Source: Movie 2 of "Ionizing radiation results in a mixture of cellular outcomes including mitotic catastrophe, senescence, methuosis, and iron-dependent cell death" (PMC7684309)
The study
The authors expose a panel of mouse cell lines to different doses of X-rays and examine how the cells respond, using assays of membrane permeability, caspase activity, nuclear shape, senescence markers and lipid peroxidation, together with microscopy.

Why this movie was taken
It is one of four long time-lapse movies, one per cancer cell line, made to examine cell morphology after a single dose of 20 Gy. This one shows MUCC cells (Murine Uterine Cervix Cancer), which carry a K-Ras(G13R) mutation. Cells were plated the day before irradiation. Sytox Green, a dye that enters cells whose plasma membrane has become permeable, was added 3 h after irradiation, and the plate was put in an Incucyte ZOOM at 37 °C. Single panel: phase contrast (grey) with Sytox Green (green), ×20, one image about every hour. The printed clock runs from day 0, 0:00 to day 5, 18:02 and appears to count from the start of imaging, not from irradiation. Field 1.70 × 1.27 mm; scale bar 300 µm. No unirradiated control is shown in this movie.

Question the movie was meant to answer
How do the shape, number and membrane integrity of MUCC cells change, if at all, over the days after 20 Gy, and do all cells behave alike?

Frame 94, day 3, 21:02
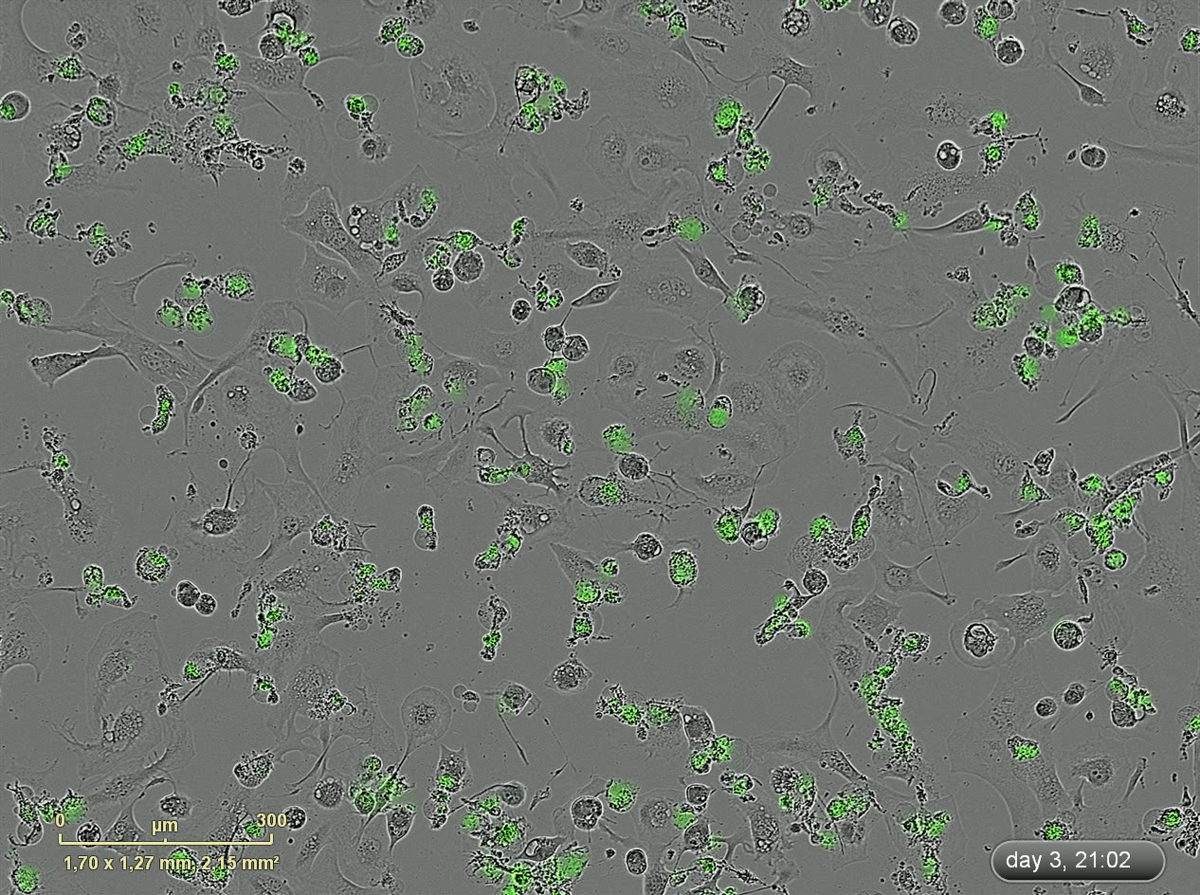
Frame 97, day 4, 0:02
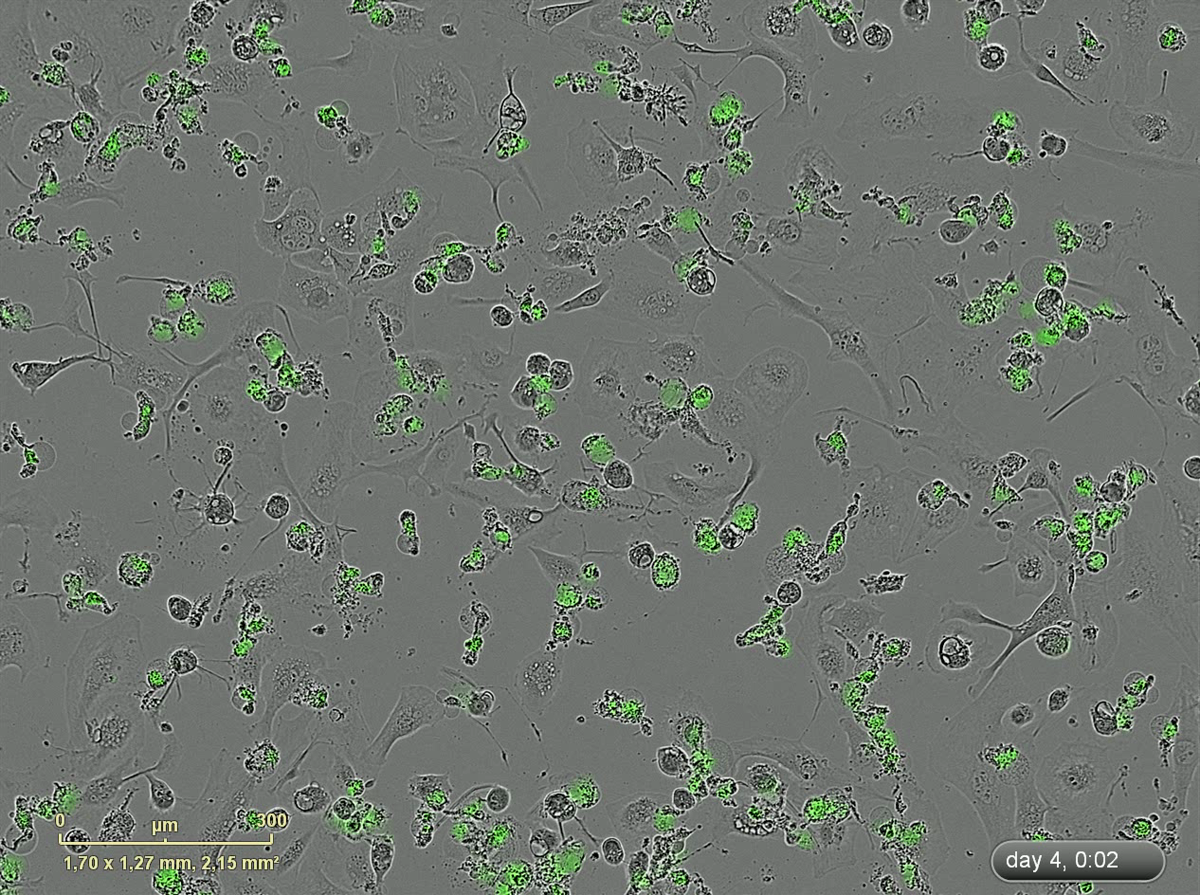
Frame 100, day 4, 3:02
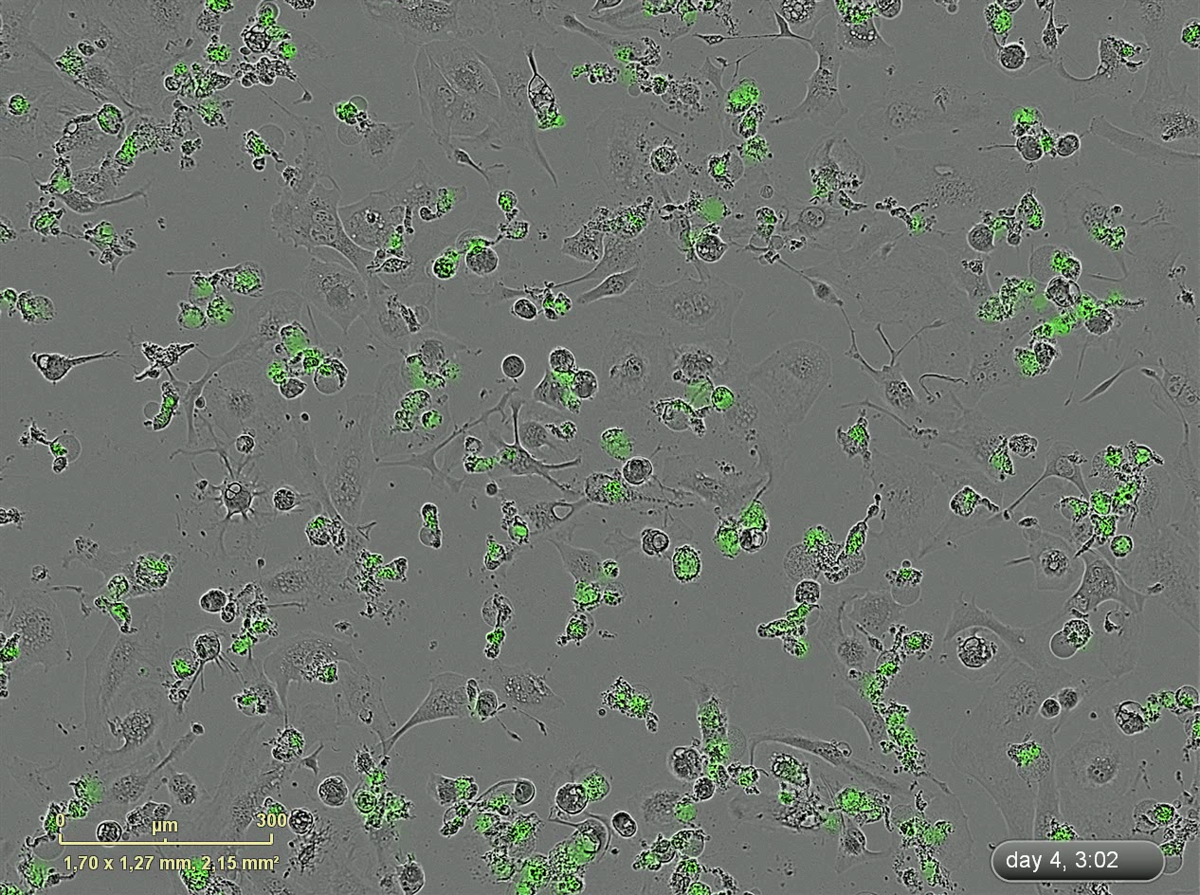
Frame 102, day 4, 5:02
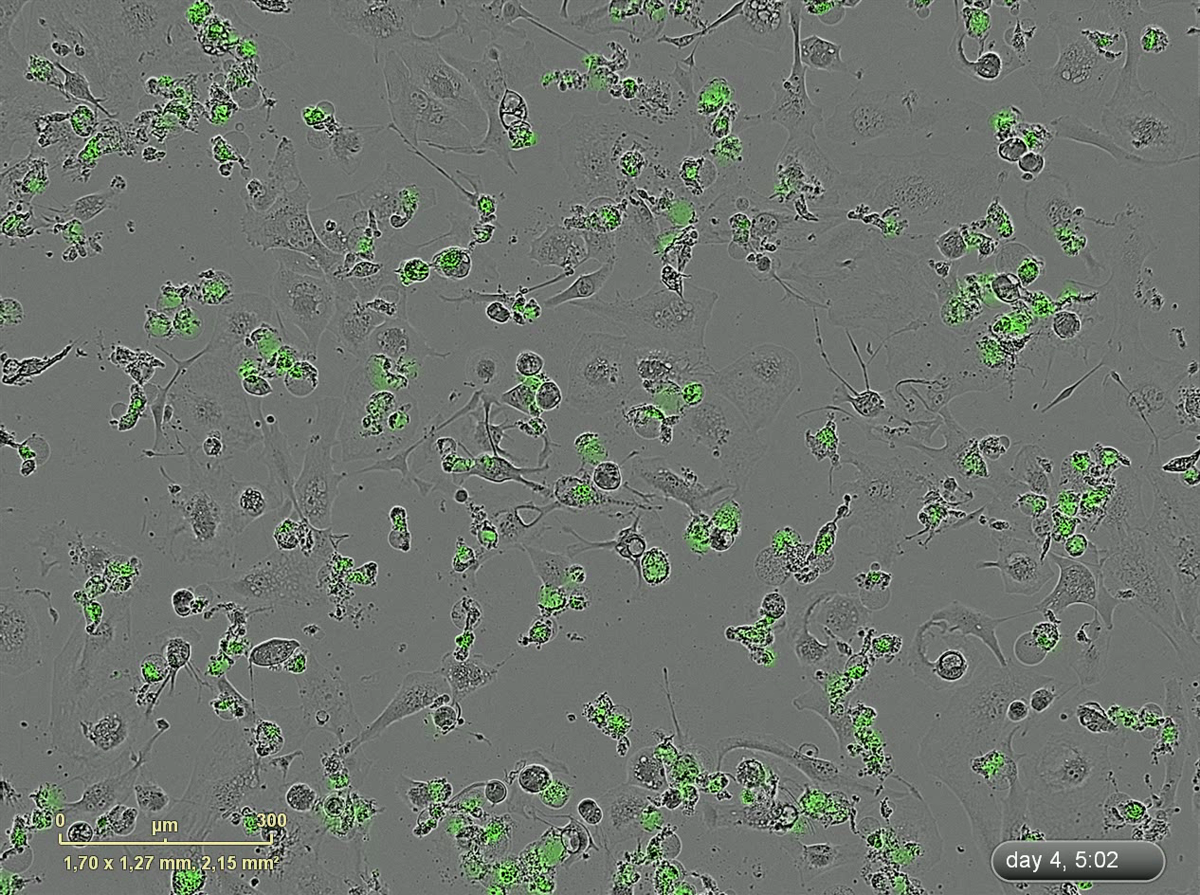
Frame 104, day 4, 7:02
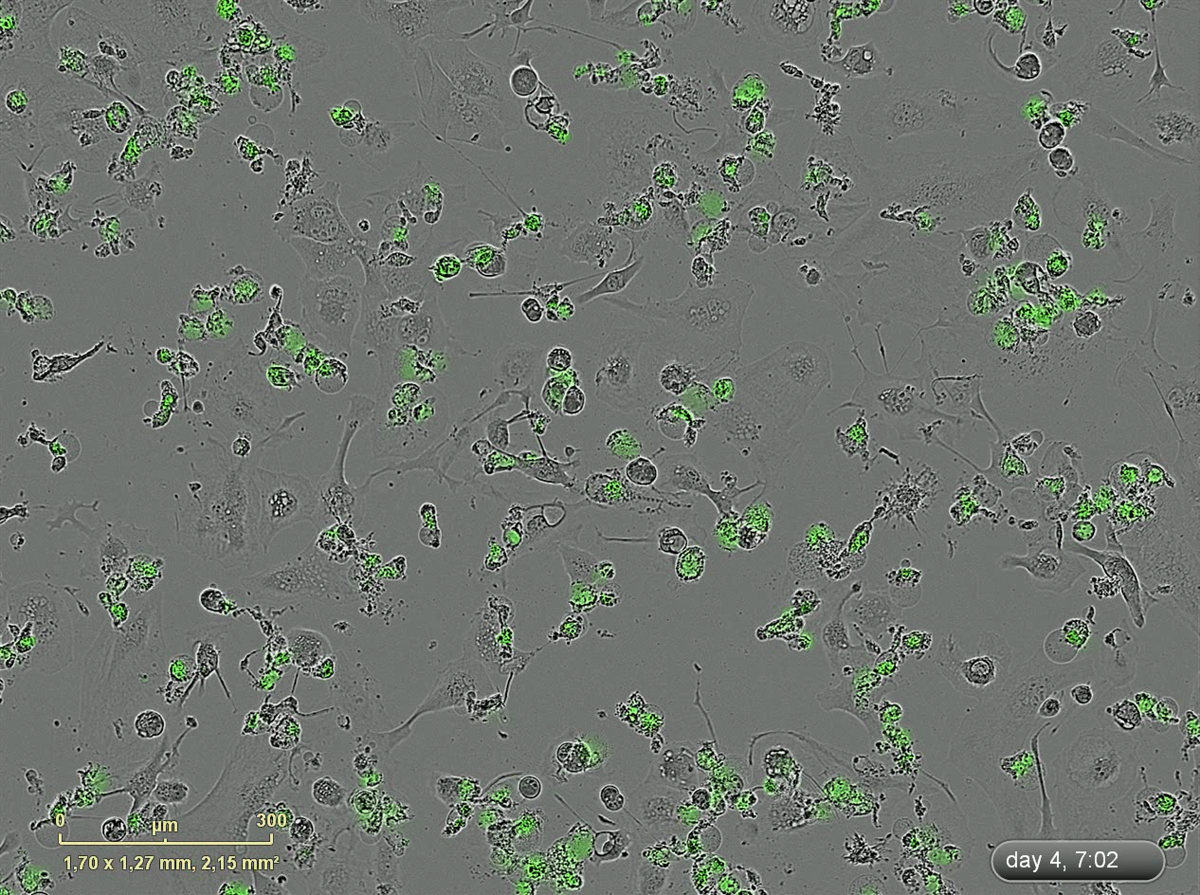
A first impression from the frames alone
One irradiated survivor grows a ring-edged clear compartment for about two days, and it deforms without visibly bursting. Seen: a small clear, dark-rimmed circle inside one unstained cell widened from about 17 µm (day 4, 3:02) to about 35 µm (day 5, 2:02) and 50 µm (day 5, 9:02). The cell body meanwhile became a ring with thin arms. Grey material lay across the ring from about 8:02. The ring then became angular, oval and finally a teardrop. Sytox stayed out. Inference: it may be one giant vacuole (macropinosome or endosome origin, possibly helped by mutant K-Ras), or a transcellular opening held by a contractile rim. The late angular shapes that relax when the arms withdraw suggest rim tension. The early round growth inside the cell suggests a filling vacuole. One could convert into the other, if a vacuole fuses with both the upper and lower membranes. Neither structure is mentioned in the background.

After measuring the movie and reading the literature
One irradiated cell blown into a single-vacuole ring
Four to five days after a heavy X-ray dose, one mouse cancer cell (1 of 1 with this form) became almost filled by a single clear compartment that later widened and went slack while the cell kept out the death dye; this is probably one giant vacuole of the kind the paper already counts as methuosis.

The observation holds for one cell. Near the field centre an unstained MUCC cell, followed from well before the event, rounds up, acquires several phase-lucent bodies and by frame 100 carries one clear, dark-rimmed circle. Its rim widens from 22.5 to about 40 µm by frame 123, pauses, then steps from 41.6 to 56.6 µm between frames 126 and 131. It stays near-circular until 133, then becomes angular and teardrop-shaped. No Sytox signal appears in its interior. The last frame is a duplicate, and the fate is not shown.

What decides between vacuole and hole, a z-stack with membrane and fluid dyes, does not exist; nor does an unirradiated movie. Cause, origin and any role for K-Ras are therefore untested.

The best reading is one giant vacuole. It begins among smaller vacuoles inside the cell and shows a double contour just before the late step. A speckled, nucleus-like patch spans the ring at frames 129-135, so cell material still covers it then. Flattening could explain the step without new fluid, by a volume estimate. At the end the interior is more textured than bare plastic (7.3-7.6 against 1.7-2.6 SD), but that texture is falling, rim halo may contribute, and mean brightness is near background. A late opening thus remains possible.

Context from other cells is mixed. I followed seven giant-vacuole cells by eye in sampled frames, chosen because they were conspicuous: this one, a MUCC neighbour, one CT26 and four 71-7 cells. Two emptied their large vacuoles and were still spread and unstained when last viewed: the MUCC neighbour, and a 71-7 cell that merged many vacuoles into two chambers, emptied nearly all within one hour (frames 126-127) and was still spread at frame 161, where the green in the crop comes from adjacent corpses. Two 71-7 cells fragmented and took up dye, and a third was beside or under dye at the crop edge. This cell and the CT26 cell had not resolved. So some vacuolated cells recover and others die; no rate follows.

The attached corpse also circled the ring clockwise about 1.7 times, chiefly at frames 114-127. Whether the cell turned or merely carried it is undetermined.

The paper counts such vacuoles as methuosis and shows multi-chambered examples, not this cell. A reversible giant unilocular vacuole compatible with survival is published for detached epithelial cells. What is left as new is one irradiated, adherent cancer cell reaching that single-vacuole state and then slackening: a new case of a known kind.

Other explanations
1) Vacuole that opens late, leaving a ring-shaped cell round a hole (about 15%). For: lucency lost at the step; patch retreats to the rim at 136-137; slack angular outline; interior mean near background; texture falling. Against: patch spans the lumen to 135; residual texture at 139; the ring is much wider than the endothelial tunnels of PMC5490010 (about 10 µm maximum radius), which formed by another route.
2) Cell-in-cell (entotic) vacuole with inner cell lost, or swollen phagosome (about 5%). Against: no inner cell seen entering; the neighbouring corpse stays outside. Not excluded at this resolution.
3) Transcellular opening from the start (about 3%). Against: begins as one of several lucent vacuoles in a rounded cell.
4) Floating bubble, debris ring or dead balloon (about 2%). Against: continuous descent from a tracked cell, moving radial arms, no Sytox.

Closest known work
Nearest: PMC11542918 (opened). Same: vacuoles coalesce into one giant unilocular vacuole filling most of the cell, cells survive, reversible. Differs: suspended MCF-10A with actin disruption, no radiation; removed by gradual break-up. New here: the single-vacuole form in one irradiated adherent cancer cell, with its two-step widening and slackening.
PMC7684309 (source, opened): same cells and dose, vacuolated cells counted; no single-cell course.
PMC4329815 (opened): methuosis review; macropinosomes coalesce into large vacuoles and membrane integrity is finally lost, which did not happen here before the movie ended.
PMC5342458 (opened): review; vacuolization transient or irreversible; one or several vacuoles can fill nearly the whole cell (HPV koilocytes).
PMC5490010 (opened): toxin-induced endothelial tunnels with actomyosin rim.
PMC8185649 (abstract only): endothelial cells recognise and seal transcellular holes.

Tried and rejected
Floating bubble or dead balloon: rejected by tracking back. Stage shift or repeated frame as cause of the shape change: rejected. Interior as blank as plastic at the end, as an open hole predicts: not met, but weakly. Claim that vacuolated cells generally recover: rejected on counts, 2 of 7. First ring detector returned nothing and was not used. A search on rotation of single cells returned nothing relevant.

